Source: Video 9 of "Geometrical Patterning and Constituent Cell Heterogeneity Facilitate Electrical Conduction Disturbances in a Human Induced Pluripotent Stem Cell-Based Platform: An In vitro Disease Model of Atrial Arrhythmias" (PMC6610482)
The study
The authors make atrial-like cardiomyocytes from human induced pluripotent stem cells (201B7 line, retinoic acid-treated), plate them as flat sheets in silicone moulds, alone or with human atrial fibroblasts, and study how tissue shape and cell mixture affect electrical conduction.

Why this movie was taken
It most likely shows a sheet of 70% atrial-like cardiomyocytes and 30% atrial fibroblasts in a mould where a narrow strand (1 to 2 mm) on the left opens into a wide circular area on the right. Electrical pacing, probably 4.5 Hz, is delivered to the left, outside the field. Cells carry the voltage dye FluoVolt; blebbistatin suppresses contraction. The grey image is the preparation; the coloured overlay is not explained but presumably marks the processed voltage signal. Single panel, field about 5.8 × 4.8 mm, sampled every 5 or 10 ms; no printed clock.

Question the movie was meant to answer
How does electrical activity behave over time and space in this paced, patterned coculture?

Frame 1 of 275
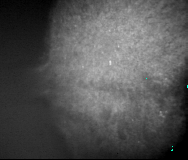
The tissue is a sheet of atrial-like cardiomyocytes, probably mixed with about 30% atrial fibroblasts, filling a mould whose narrow strand opens into a wide chamber. Each paced myocyte fires when sodium channels, with help from L-type calcium channels, depolarise it, and gap-junction current then brings its neighbours to threshold. Fibroblasts do not fire; in other cocultures non-excitable cells coupled to myocytes load them electrically and slow conduction [PMC7113375]. At the strand's mouth a few excited cells must supply current to many resting ones, so source-sink mismatch, a known cause of block at tissue expansions [PMC4217357], is greatest there. Pacing at about 4.5 Hz leaves roughly 220 ms per cycle for sodium channels to recover, so the experiment tests whether every impulse crosses the expansion, or whether some are delayed, blocked or turned into re-entry.

For now the sheet appears electrically quiet, probably between beats: the presumed activation overlay marks only a few isolated spots, one inside the distal chamber and the others near the distal edge of view, too scattered to be a wavefront and possibly noise or the remnant of an earlier wave. The chamber's strand-side wall is visible, but its tissue runs out of view elsewhere. The cells stain densely but more patchily in the lower half, perhaps reflecting uneven cell cover; this baseline FluoVolt brightness does not itself report voltage.

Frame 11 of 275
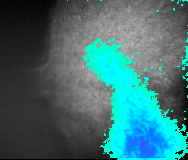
A paced impulse enters the chamber but weakens as it goes. Cells at the strand mouth fire by frame 3, activity bulges into the chamber as a convex cap, then shrinks by frame 9 to faint fragments near the centre. Its leading edge covers about 1.8 mm in six frames, roughly 1.5 cm/s if frames are 20 ms apart, the interval implied by matching mouth rhythms to pacing here and in the 4 Hz movie. The fading fits source-sink loading, with the curved front spreading its depolarising current over more resting cells; fibroblasts and incomplete sodium-channel recovery may add to it. Mouth cells lose their signal after about four or five frames (80-100 ms), so they may fire only brief action potentials, or their dim signal may drop below threshold early.

At frame 10 a much stronger band appears from the centre to the lower edge of view. Its upper end continues the strand impulse, but its lower end is already the stronger and lies too far for that slow, fading front to have reached in one frame. A second wave, from a local focus or from tissue below the view, has therefore probably entered there; conduction too weak to be marked remains possible.

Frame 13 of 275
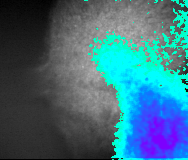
The excitation is now sweeping through the distal chamber, turning from the lower edge of view toward the distal side and beginning to spread up it. Its front advances 1-1.6 mm in two frames (roughly 2.5-4 cm/s at about 20 ms per frame), while the strand-facing edge shifts only about 0.1 mm, so the active band broadens. Its central end also shifts far less than its outer part. This turning about a nearly fixed edge makes re-entry more plausible than a simple paced planar wave, but a front bending around poorly excitable cells would look similar, and no full circuit is visible here.

At a sharply curved inner end, each excited cell feeds many resting neighbours, which probably explains the weaker, slower activity there. Cells in the outer arm show a stronger signal that grows over three frames, suggesting sustained depolarisation rather than an instantaneous activation marker. Speckles beyond the front, near the dim distal edge of view, may be noise.

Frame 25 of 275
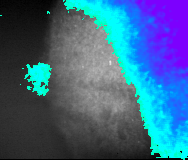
The excitation is turning through the chamber: it has climbed the distal side, filled the upper distal half and now runs along the upper edge of view back toward the strand. That last advance covers about 1.5 mm in two frames (near 4 cm/s at about 20 ms per frame), while the strand-facing edge creeps distally by less than 1 mm. This strengthens re-entry, although the circuit is not closed and the front may partly be travelling in tissue out of view. The strand-side cells ahead are unmarked, so presumably repolarised and excitable again.

Behind the front, lower distal cells lose signal gradually, and the trailing edge creeps distally, probably as potassium currents repolarise them. These cells stay marked for at least 14 frames (about 280 ms), longer than a 220 ms paced cycle, so the overlay tracks depolarisation itself and the chamber could not follow every beat.

The strand meanwhile delivers its next impulses. Mouth cells fire at frame 14, recruit about 0.5 mm of strand-side wall, then fall silent by frame 18 without entering the chamber. They fire again at frame 25. Arrivals at frames 3, 14 and 25 keep an 11-frame rhythm, as regular pacing would.

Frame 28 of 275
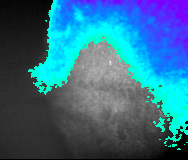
The turning wave and the paced impulse at the strand mouth now meet and fuse. The mouth patch grows up the wall while the turning front comes down it, and by frame 27 they form one continuous band, having closed a gap of about 0.7 mm in one frame from both sides. The impulse is the next paced beat, arriving 11 frames after the one at frame 14, which is one 4.5 Hz cycle at about 20 ms per frame.

Where the fronts collide, neither can continue, because the cells behind each are refractory. Only the free edge facing the chamber centre can advance, and it moves just 0.2 mm or so in the last frame (about 1 cm/s), perhaps into incompletely recovered or poorly coupled cells. Meanwhile the lower distal cells repolarise in ragged patches, reopening excitable tissue. The paced input could therefore reset or sustain the rotation, so self-sustained re-entry remains unproven.

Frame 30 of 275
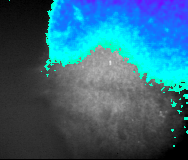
The first-excited cells are recovering, so the active region contracts from both ends while still creeping forward at its middle. On the distal side the signal withdraws upward by about 1.2 mm in two frames, leaving only specks near the dim edge of view. The lower distal cells fired first, so repolarisation, probably driven by potassium currents, follows the activation order there. Upper distal cells are also weakening.

At the strand mouth, cells lose their signal after only about four frames' marking, far shorter than distally but much the same as after the two earlier impulses. Collision with the chamber wave therefore does not prolong their response. They may fire brief, weak action potentials at this rate, be pulled down by repolarising strand neighbours, or have a dim signal that falls below threshold early.

The edge facing the chamber centre still advances about 0.2 mm, its strand-side flank filling in. Much of the lower chamber is unmarked and potentially excitable, but no wave has yet re-entered it, so the circuit remains open.

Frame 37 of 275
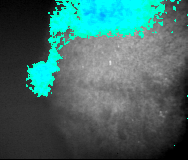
The rotating wave is dying out. Its advance toward the chamber's centre has stopped and its edge now retreats by about 0.4 mm, while signal weakens across the whole upper chamber, as expected when potassium currents repolarise the cells. The distal cells, excited earlier in the turn, recover first and raggedly, leaving a shrinking patch at the upper edge of view. This wave did not re-enter the unmarked lower chamber, so the cells ahead of it were probably still refractory or received too little current.

A fresh excitation then arises at the strand mouth: a discrete patch appears at frame 36 and enlarges at frame 37, linking along the strand-side wall to the fading tissue. It spreads first along the wall rather than into the centre, perhaps because fewer resting cells load it there. It comes 11 frames after the last arrival, as the two before it did, so these are successive paced beats and the displayed frames are about 20 ms apart if pacing is 4.5 Hz.

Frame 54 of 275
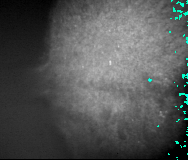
The strand keeps delivering impulses, but none crosses the expansion visibly. The impulse that reached the mouth at frame 36 breaks up along the wall by frame 40. The next, at frame 47, pushes about 0.6 mm past the mouth into the chamber by frame 50, weakens at 51 and is gone by 53. The cells ahead had been unmarked for many frames, so source-sink mismatch is a more likely cause than refractoriness alone, although slow sodium-channel recovery or fibroblast loading could contribute.

Meanwhile the upper chamber finished repolarising by about frame 45, so the rotation ended without completing a circuit.

Mouth activations keep recurring every 11 frames, about 220 ms, which is the 4.5 Hz pacing cycle. The strand's cells therefore follow every beat while the chamber rests.

A small distal spot stays fixed in place from about frame 47, and specks spread near the distal edge of view, resembling frames 1-8. The fixed spot is probably an artefact. The specks could be early depolarisation before another distal wave, but that edge is dim and noise remains possible.

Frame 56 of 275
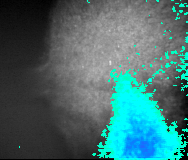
The lower distal chamber fires again, this time with no visible link to the strand. The last strand impulse had faded by frame 53, yet at frame 55 cells are marked in a wedge of about 2 mm from the lower edge of view toward the chamber's centre. This repeats the frame 10 band 45 frames later, so that band may not have needed the strand impulse whose path it joined. The distal spot looks incidental, since activity does not spread from it.

The signal is strongest at the lower edge of view, where cells depolarise further by frame 56. A wave entering from unseen tissue, or a focus there, is therefore likelier than continuous re-entry after such a quiet pause. In the 4 Hz movie of what looks like the same sheet, waves plainly sweep in across the whole lower edge. Slow, unmarked conduction from the strand remains possible, because the wedge follows the frame 47 arrival by eight frames, much as the first band followed frame 3 by seven.

The wedge's tip advances about 0.6 mm, while its strand-side flank moves about 0.3 mm. Strand-side cells may be less excitable, poorly coupled or still refractory after the last strand impulse, an asymmetry that could favour another one-way turn.

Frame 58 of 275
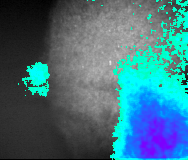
The lower distal excitation is repeating its one-way turn. Cells along the wedge's distal flank fire in sequence, carrying the front at least 1 mm to the distal edge of view in two frames (about 2.5 cm/s or more at about 20 ms per frame), while cells behind it depolarise further. Specks ahead in the upper distal chamber thicken and touch the front; they may be weak early depolarisation, but this edge of the field is dim and noise is just as likely.

On the strand side the cells lose their signal instead, and the edge withdraws about 0.4 mm. Signal lost so soon after appearing suggests partial, electrotonic depolarisation that failed to regenerate, consistent with one-way block there.

A new impulse reaches the strand mouth, from specks at frame 57 to a patch about 1 mm across at frame 58. It arrives too late to have started the wedge, but keeps the 11-frame rhythm. The chamber wave's 45-frame repeat is close to four such beats, so coupling to pacing remains possible alongside a separate source.

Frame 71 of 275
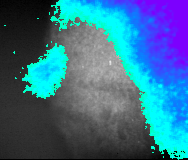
The lower distal excitation has made the same one-way turn as the first wave. Its front climbs the distal side by about frame 63, then runs along the upper edge of view, covering roughly 1.4 mm from frame 69 to 71 (about 3.5 cm/s at about 20 ms per frame). Specks ahead of it thin before it arrives, which favours noise over early depolarisation.

Lower distal cells fade from about frame 65, and their edge withdraws distally, so repolarisation again follows activation order. Lower and upper distal cells stay marked for over 12 frames, longer than the 11-frame beat at the mouth. Such long action potentials probably stop the chamber following every beat.

The frame 58 impulse faded at the mouth by frame 63 despite unmarked tissue ahead, again favouring source-sink block. The next arrives at frame 69 and, by 71, lies about 0.5 mm from the turning front. The collision seen at frame 27 looks set to recur, about 45 frames later, supporting a repeating relationship, though not proving re-entry.

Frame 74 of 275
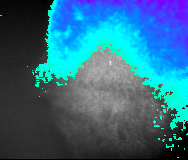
The turning wave and the paced impulse have collided again. The strip of unmarked strand-side cells between them, about 0.5 mm wide, fired by frame 72, fusing both activations about 45 frames after the first merger and four mouth beats on. That strengthens a stable, roughly 4:1 relationship, though not its cause. Cells along the strand-side wall then depolarise further by frame 73, probably because their neighbours, now depolarised too, no longer drain current from them.

The cells at the mouth still lose their signal by frame 74, about five frames after firing, as they did before. Fusion did not prolong their activity, so a locally brief response, or a dim signal, fits better than withdrawal of neighbouring current.

Only the edge facing the chamber's centre still advances, about 0.2 mm per frame (roughly 1 cm/s), slower than along the upper margin and consistent with failing drive. Lower distal cells meanwhile repolarise raggedly, their edge withdrawing over 1 mm. The lower chamber has not been re-entered.

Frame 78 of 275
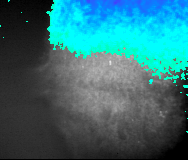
The turning wave has lost its drive and is repolarising without re-entering the lower chamber. Cells at the edge facing the chamber centre still recruit neighbours over about 0.15 mm by frame 75, then barely advance, while signal falls across the upper chamber. With the cells behind them already repolarising, edge cells probably supply too little current to continue, as when the first wave died near frame 37.

Recovery closes in from both sides. Distal cells lose their signal raggedly, withdrawing the edge by over 1 mm. Mouth cells go quiet by frame 77, and the edge along the strand-side wall withdraws nearly 1 mm by frame 78. Those strand-side cells fired last yet recover early, so repolarisation does not follow activation order throughout the chamber, as I had implied. They may fire shortened action potentials after incomplete recovery, or be pulled down by resting strand neighbours. No new mouth impulse appears yet.

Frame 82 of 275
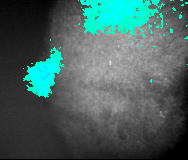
The strand delivers its next impulse while the chamber finishes repolarising. Mouth cells begin to depolarise as scattered specks at frame 80 and form a continuous patch about 1 mm tall by frame 81, 11 frames after the last arrival and about 44 after the equivalent frame 36 event. The 4:1 pattern therefore holds so far.

By frame 82 the impulse has recruited cells for about 0.4 mm up the strand-side wall (roughly 2 cm/s at the estimated 20 ms per frame), but its edge facing the chamber centre moves less. The wall cells were active only a few frames earlier, while the lower chamber has rested far longer, so refractoriness alone cannot explain this choice of path. Lower electrical load along the wall, better coupling or residual depolarisation there could.

In the upper chamber, strand-side cells fragment and go quiet by frame 82, while cells midway along the upper edge of view, which fired earlier, stay marked. This supports shorter action potentials on the strand side.

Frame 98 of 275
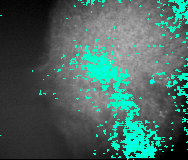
The strand impulse now travels well into the chamber after its predecessor failed. The frame 82 impulse is gone by 85, and the chamber then rests until a new one appears at the mouth as specks at frame 91, 11 frames after the last. It recruits cells along the wall and enters the chamber on a broad convex front. By 97 it has reached about 1.4 mm past the mouth (close to 1.5 cm/s at about 20 ms per frame), but the marking thins as it advances and the mouth goes quiet. The long rest probably lets sodium channels recover enough to carry it farther than the impulses before it.

By frame 98 weakly depolarised cells form a band from the centre to the lower edge of view. The upper end continues the strand impulse. The lower end appears in the same frame, a millimetre or more beyond that front, and specks in the lower distal chamber precede it. This resembles the sequences at frames 10 and 55, about 44 frames apart, each following a mouth arrival by seven or eight frames. That steady delay favours some dependence on the strand, while the separate lower onset favours a wave arriving from tissue below the view, so the two may simply meet here.

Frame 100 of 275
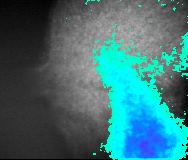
The band has become a full excitation of the lower distal chamber, and its one-way turn is beginning a third time, about 44 frames after the second. Cells along more than 3 mm, from the lower edge of view to the centre, strengthen almost together by frame 99. A front arriving broadside would do this, as would a fading strand impulse meeting a second wave. The deepest depolarisation is still at the lower edge of view, so a source there or beyond is at least as likely as a strand impulse that crossed weakly and then regenerated.

The distal flank then recruits cells for about 0.4 mm in one frame (roughly 2 cm/s at the estimated 20 ms). Strand-side cells instead lose their weak signal, and that flank stalls or withdraws by up to 0.3 mm, again suggesting depolarisation that failed to regenerate. Here the strand impulse had just passed through those cells, so they may also be refractory.

By frame 100 a ragged, weakly marked bridge reaches from the central tip toward the distal edge of view, beyond a dim unmarked patch. The front may be bypassing poorly excitable cells, or the dye signal there may be too faint to register.

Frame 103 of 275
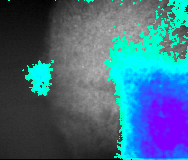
The third wave is completing the first part of its turn: lower distal cells have fired across to the distal edge of view, and the continuous front climbs that side by roughly 1.8 mm in three frames (about 3 cm/s at the estimated 20 ms per frame). The dim patch that seemed bypassed at frame 100 is recruited by 102, so its cells are excitable and were probably just reached later. Weak, patchy signal runs ahead into the upper distal chamber, perhaps from early or electrotonic depolarisation, though noise is likely in this dim region.

The strongest depolarisation shifts about 1 mm distally and inward from the lower edge, as expected when cells reach their peak in sequence. Strand-side cells keep losing signal, and that edge withdraws 0.3-0.4 mm, so the one-way block holds.

Meanwhile the next strand impulse appears as specks at 102 and a patch about 1 mm tall at 103, about 45 frames after the equivalent arrival. The 4:1 pattern continues.

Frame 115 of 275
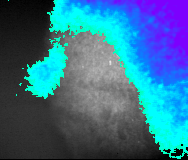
The third excitation has swept up the distal side and along the upper edge of view, with peak depolarisation moving from the lower to the upper distal chamber. Cells near that upper edge carry the front 1.2-1.5 mm strandward between frames 111 and 113 (3-4 cm/s at the estimated 20 ms per frame). Until then, its inner end slides roughly 1.3 mm up a nearly fixed strand-facing edge, so the turn follows a line of block. The front probably rounds the upper end of that line where the cells ahead are excitable again, and it may also be advancing in tissue above the view.

Lower distal cells fade progressively from about frame 109, but many stay marked for over 15 frames, longer than one mouth beat. The patchy signal ahead of the front thins by 105, favouring noise.

The frame 103 impulse recruits wall cells for about 0.4 mm, then almost vanishes by 107. Its successor appears at 113 and, by 115, only a speckled gap of about 0.3 mm separates it from the turning front, 44 frames after the comparable approach.

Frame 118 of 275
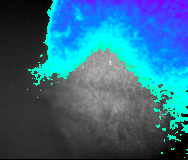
The turning wave and the paced impulse have met a third time, and the signal has not looped back into the lower chamber. The cells between them fire by frame 116, 44 frames after the previous fusion, which itself came 45 frames after the first. A free-running focus would probably drift against pacing, so this precision favours a chamber wave phase-locked to every fourth beat, though an entrained second source would look the same.

Strand-side wall cells then depolarise much more strongly by 117-118 than when isolated strand impulses failed there. They can therefore respond vigorously, which suggests that those failures reflect weak drive against a heavy load more than inexcitable tissue. The mouth again loses most signal within about five frames.

The edge facing the chamber centre advances 0.15-0.2 mm per frame (about 1 cm/s at the estimated 20 ms), while its distal flank stalls. Lower distal cells repolarise raggedly, withdrawing their edge about 1 mm and ending the marking in the order it began.

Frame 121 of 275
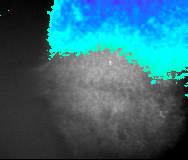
The third turning wave has lost its forward drive and is now repolarising. Cells at the edge facing the chamber centre recruit no clear new tissue after frame 118, and by 121 that edge is starting to fray. The signal also falls across the upper chamber, so cells behind the edge probably have too little depolarising current left to bring their neighbours to threshold. The lower chamber, unmarked since its cells recovered, is again not re-entered.

Recovery closes in from both ends. Distal cells, excited earlier, go quiet as ragged islands, pulling back the continuous edge by roughly 1 mm or more, mostly by frame 120. Mouth cells fall silent by 120, while wall cells just above them stay marked. Collision therefore still does not prolong the mouth's response, which is probably brief or close to the detection limit.

The stall and recovery closely match those 44 frames earlier, so recovery as well as activation follows the roughly 4:1 rhythm.

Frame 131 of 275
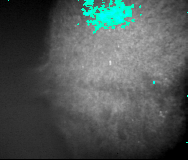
The chamber finishes most of its repolarisation just as the next strand impulse arrives and dies. Mouth cells begin to depolarise as specks at frame 124, 11 frames after the last arrival and 44 after the comparable event at frame 80, so the 4:1 rhythm holds so far.

By 125 a thin bridge along the wall joins the impulse to the remaining chamber activity, and by 126 it has filled about 0.6 mm of quiet wall cells (roughly 1.5 cm/s at the estimated 20 ms per frame). Those wall cells had gone quiet five to seven frames earlier, so they recover within about 100-140 ms, enough to fire again. Cells farther up the wall keep fragmenting after contact, with no renewed strengthening, so they are probably still refractory and close that route. The front barely moves toward the rested chamber centre, where source-sink load again seems the better explanation.

The mouth is almost silent by 129 and the wall by 131. Only cells midway along the upper edge of view remain marked, again consistent with longer action potentials there than on the strand side.

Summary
Paced myocytes pass depolarising current through gap junctions, but the few cells at the strand mouth must excite a much larger chamber. The mouth fires 25 times in 275 frames, every 11.1 frames on average, which is the 4.5 Hz cycle at 20 ms per displayed frame; the companion movie's 12.5-frame rhythm fits 4 Hz on the same scale. Seven chamber waves begin at or just inside the lower edge of view, near frames 10, 55, 98, 143, 187, 213 and 244. The first five are 43-45 frames apart, about one per four mouth beats. Each dies on its strand side, spreads distally, runs up and returns along the upper edge of view, meeting a later strand impulse near frames 27, 72, 116, 160 and 205. Most other impulses fade at the mouth or along its wall. The fifth wave pushes about 0.5 mm farther toward the centre, and a sixth starts at the lower edge only 26 frames after the fifth, while the upper chamber is still depolarised. The sixth stalls near the upper strand-side wall without fusing. A seventh follows after about 31 frames and fuses near frame 262.

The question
The movie answers partly. The strand follows pacing one-to-one, whereas the chamber follows about 4:1 for five waves and then breaks that rhythm. Its activity is a one-way turn around a line of block, with no completed circuit in view. The source is not settled. Strand impulses fade toward the centre before the frame 10 and 98 waves, and most waves follow a mouth arrival by seven or eight frames. Yet the lower end is strongest, starts separately at frames 55, 213 and 244, and tissue continues out of view. In the 4 Hz movie of what looks like the same sheet, waves enter across the whole lower edge every 18.7 frames, two per three beats. A wave arriving through unseen tissue, either a hidden route from the strand or re-entry, therefore fits better than direct crossing at the mouth. Without a matched monoculture comparison, fibroblasts' contribution cannot be judged.

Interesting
1. The chamber fires about once per four beats at 4.5 Hz but twice per three at 4 Hz. Rate-dependent block of a slow route from the strand would do this better than a free-running focus. I am sure of the ratios, less sure of the cause. Stepwise pacing rates with the whole mould in view would test it.

2. The early sixth wave is the best candidate for re-entry. It starts two frames after the previous wave's edge begins to retreat, across about 2 mm of unmarked tissue. An early wave from outside the view would look the same. Stopping pacing at that moment would separate self-sustained rotation from driven waves.

3. Mouth cells stay marked for about four frames (80 ms), but distal cells for 17-20 (340-400 ms), longer than one beat. At 4 Hz the lower distal cells stay marked for about 11 frames (220 ms). Action potentials may be shorter near the strand and longer in a chamber that fires less often. I am moderately unsure, because dim signal can cross a display threshold late and leave early. Normalised raw FluoVolt traces and microelectrode recordings would settle it.

